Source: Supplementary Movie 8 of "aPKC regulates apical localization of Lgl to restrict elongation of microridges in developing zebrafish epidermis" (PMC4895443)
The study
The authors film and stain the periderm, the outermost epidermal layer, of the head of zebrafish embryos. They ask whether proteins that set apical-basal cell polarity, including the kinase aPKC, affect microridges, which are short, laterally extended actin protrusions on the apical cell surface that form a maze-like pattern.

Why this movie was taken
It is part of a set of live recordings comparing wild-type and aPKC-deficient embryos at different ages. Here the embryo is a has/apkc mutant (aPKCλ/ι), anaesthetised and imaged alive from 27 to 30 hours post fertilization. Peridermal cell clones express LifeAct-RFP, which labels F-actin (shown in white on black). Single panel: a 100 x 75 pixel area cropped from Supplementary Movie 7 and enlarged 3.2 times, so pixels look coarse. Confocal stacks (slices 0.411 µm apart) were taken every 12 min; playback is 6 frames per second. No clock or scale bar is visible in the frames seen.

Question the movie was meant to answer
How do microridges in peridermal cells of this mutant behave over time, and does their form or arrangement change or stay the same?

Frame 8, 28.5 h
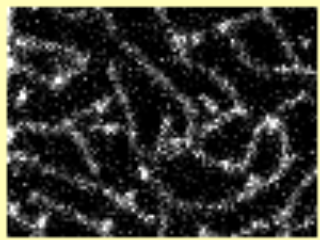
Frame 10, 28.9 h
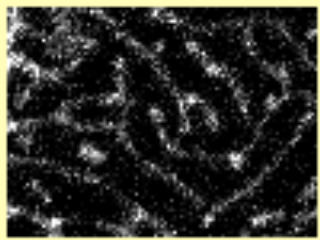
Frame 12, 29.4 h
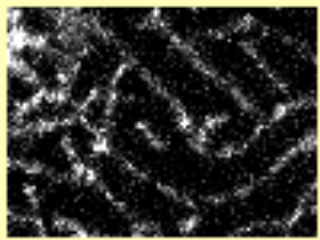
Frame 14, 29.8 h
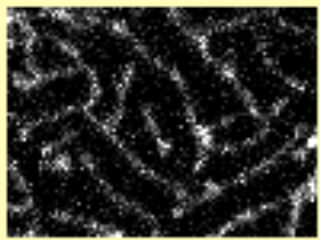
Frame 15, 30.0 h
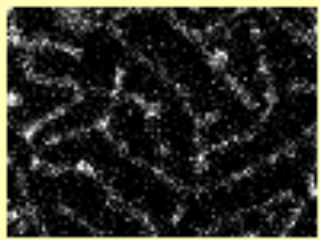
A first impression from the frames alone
The irregular network becomes nested, roughly parallel arcs while links keep changing. Seen: at 27.0-27.6 h the centre holds branches, short rods and loops pointing in many directions. From 28.7 h the ridges nest as a lower bowl or V around an inner U. At 28.9-29.4 h several straight diagonal ridges run side by side with similar gaps, and much of the V layout remains at 29.8-30.0 h. The notes say that nothing settles, but they followed links, lengths and overlap, not orientation. Inference: fusion and fission could act as reconnections that let ridges align locally, so orientation could order while connectivity stays fluid. The bends would be the remaining defects. That would separate ridge alignment from link stability in the aPKC mutant. Limit: the judgement is by eye, and one small crop could show alignment by chance.

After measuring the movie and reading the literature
Some skin-cell ridges line up while rearranging
Over three hours, actin ridges became more parallel to their neighbours in two of six mutant zebrafish skin cells (three of six by a second measure) while ridge positions kept shifting, and ridges in a normal recording lined up too.

Microridges are narrow actin walls on the surface of fish skin cells. The first reader saw a tangled network in an aPKC mutant cell settle into nested, roughly parallel arcs while its links kept changing, and proposed that fusion and fission let ridges align without stable connections.

Two limits come first. The mechanism could not be tested: frames are 12 min apart and myosin is not imaged. And the rise is not general: by alignment it holds in 2 of 6 mutant cells of one recording, by coherence in 3 of 6.

The arcs themselves are there. I asked, for each ridge, how parallel the next ridge beside it is. In the centre and lower right of the crop this score doubles, from 0.18 in the first five frames to 0.39 in the last five, at three thresholds and after early frames are thinned towards late brightness. Coherence there rises only weakly (rho 0.25), the upper right is flat, and the left third falls.

Movie 7 shows the whole field. The parent cell orders (0.25 to 0.35) beyond autocorrelated noise, and so does a lower-right cell. A hexagonal neighbour gains coherence and longer-range order, but its alignment rise is not significant. Three cells are flat. In the parent cell, order does not extend to three ridge spacings. The reader's refutation test is therefore split: the whole parent cell passes, but half of the other evidence does not follow it.

Ridge positions in the parent cell decorrelate to 0.23 over an hour, while orientation where ridges overlap agrees at 0.45; all six cells show such a gap. These are different quantities, so this suggests, without proving, that layout outlasts individual ridges. Individual link changes were not counted.

The ordering is not peculiar to the mutant. In the wild-type crop of the same age, points grow into long nested ridges and the whole-crop score rises from 0.08 to 0.28. Elongation probably explains much of that rise; the mutant starts with long ridges.

The source paper says these ridges 'stay long but are dynamic' and that patterns vary greatly; I found no measurement of orientation. Its Figure 1 shows this crop, and parallel, concentric ridges in aPKC-depleted cells at 30 hpf, without comment on order. The nearest paper opened, PMC10238495, states that wild-type microridges become parallel by 96 hpf, citing work on myosin minifilaments that I could not open.

Verdict: a probable local ordering, an early and cell-variable instance of known maturation. An aPKC-specific reading is not supported, and reconnection as the cause is untested.

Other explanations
1. Random wandering of the pattern, with a favourable region picked by eye (about 30%). For: only 2 of 6 cells rise by alignment, the left third of the crop falls, one 'mid' window falls by 0.20. Against: the parent and lower-right cells rise beyond autocorrelated noise, and every window in the parent, fingerprint and lower-right cells is positive, though windows overlap. The surrogates rest on 15 frames per cell and p values are not corrected for many measures.
2. Fading, focus or detection (about 10%). For: brightness and density fall; upper cells are clipped by the optical volume in frames 3-9. Against: simulated fading reduces the score. Focus changes were not simulated.
3. Elongation or loss of branches: longer, less branched ridges pack in parallel. Likely part of the wild-type rise, where points become long ridges. In the mutant parent cell junctions fall (6.3 to 5.0 per 100 px) but free ends rise. Not excluded; it would be a cause within the best explanation.
4. Guidance by cell borders or tissue movement. Not tested; the arcs follow the lower cell outline by eye.

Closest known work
Nearest opened: PMC10238495, wild-type microridge dynamics near 48 hpf. It states, citing van Loon et al. 2021 (Mol Biol Cell, 'Stochastic contraction of myosin minifilaments drives evolution of microridge protrusion patterns in epithelial cells'), that 'as the pattern matures, microridges organize into a parallel fashion by 96 hpf', and that myosin minifilaments promote fission and fusion. Same: ridges become parallel while remodelling. Left as new: an instance at 27-30 hpf, in 2-3 of 6 cells of one aPKC mutant recording. The 2021 paper was not found by search and not opened; my recollection that it reports rising alignment with myosin-driven fission and fusion is a lead, supported only through this citation.
PMC4309568 (opened at search words): ridge length and branching change, and orientation rearranges at wound edges; no progressive alignment in the passages read.
PMC7535935 (opened at search words): short dynamic ridges elongate into long stable ones; no alignment result in the passages read.
PMC6704121 (search abstract only): ridge structure and development.
PMC4895443: source paper, opened.

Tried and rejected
- Whole-crop alignment trend: weak (rho 0.40), so the claim is restricted to the centre and lower right.
- Field-wide ordering in the mutant: rejected; 2 of 6 cells by alignment, 3 of 6 by coherence.
- Longer-range order in the parent cell: no rise at about 3 spacings.
- Mutant specificity: rejected; wild-type Movies 3 and 4 also rise.
- Fading as the cause: simulated fading lowers the score.
- Ridge-skeleton overlap against coarse orientation: unequal smoothing made it unfair, redone at equal smoothing.
- Link changes concentrating at bends: could not be tested; position correlation is already 0.46 after one frame.
- Movie 5 and Movie 13 masks were poor (main Movie 5 cell caught only the drawn box; Movie 13 jumped between areas), so their null alignment trends carry little weight. Movie 3 masks include the drawn box and leakage, so the clean Movie 4 crop carries the wild-type claim.

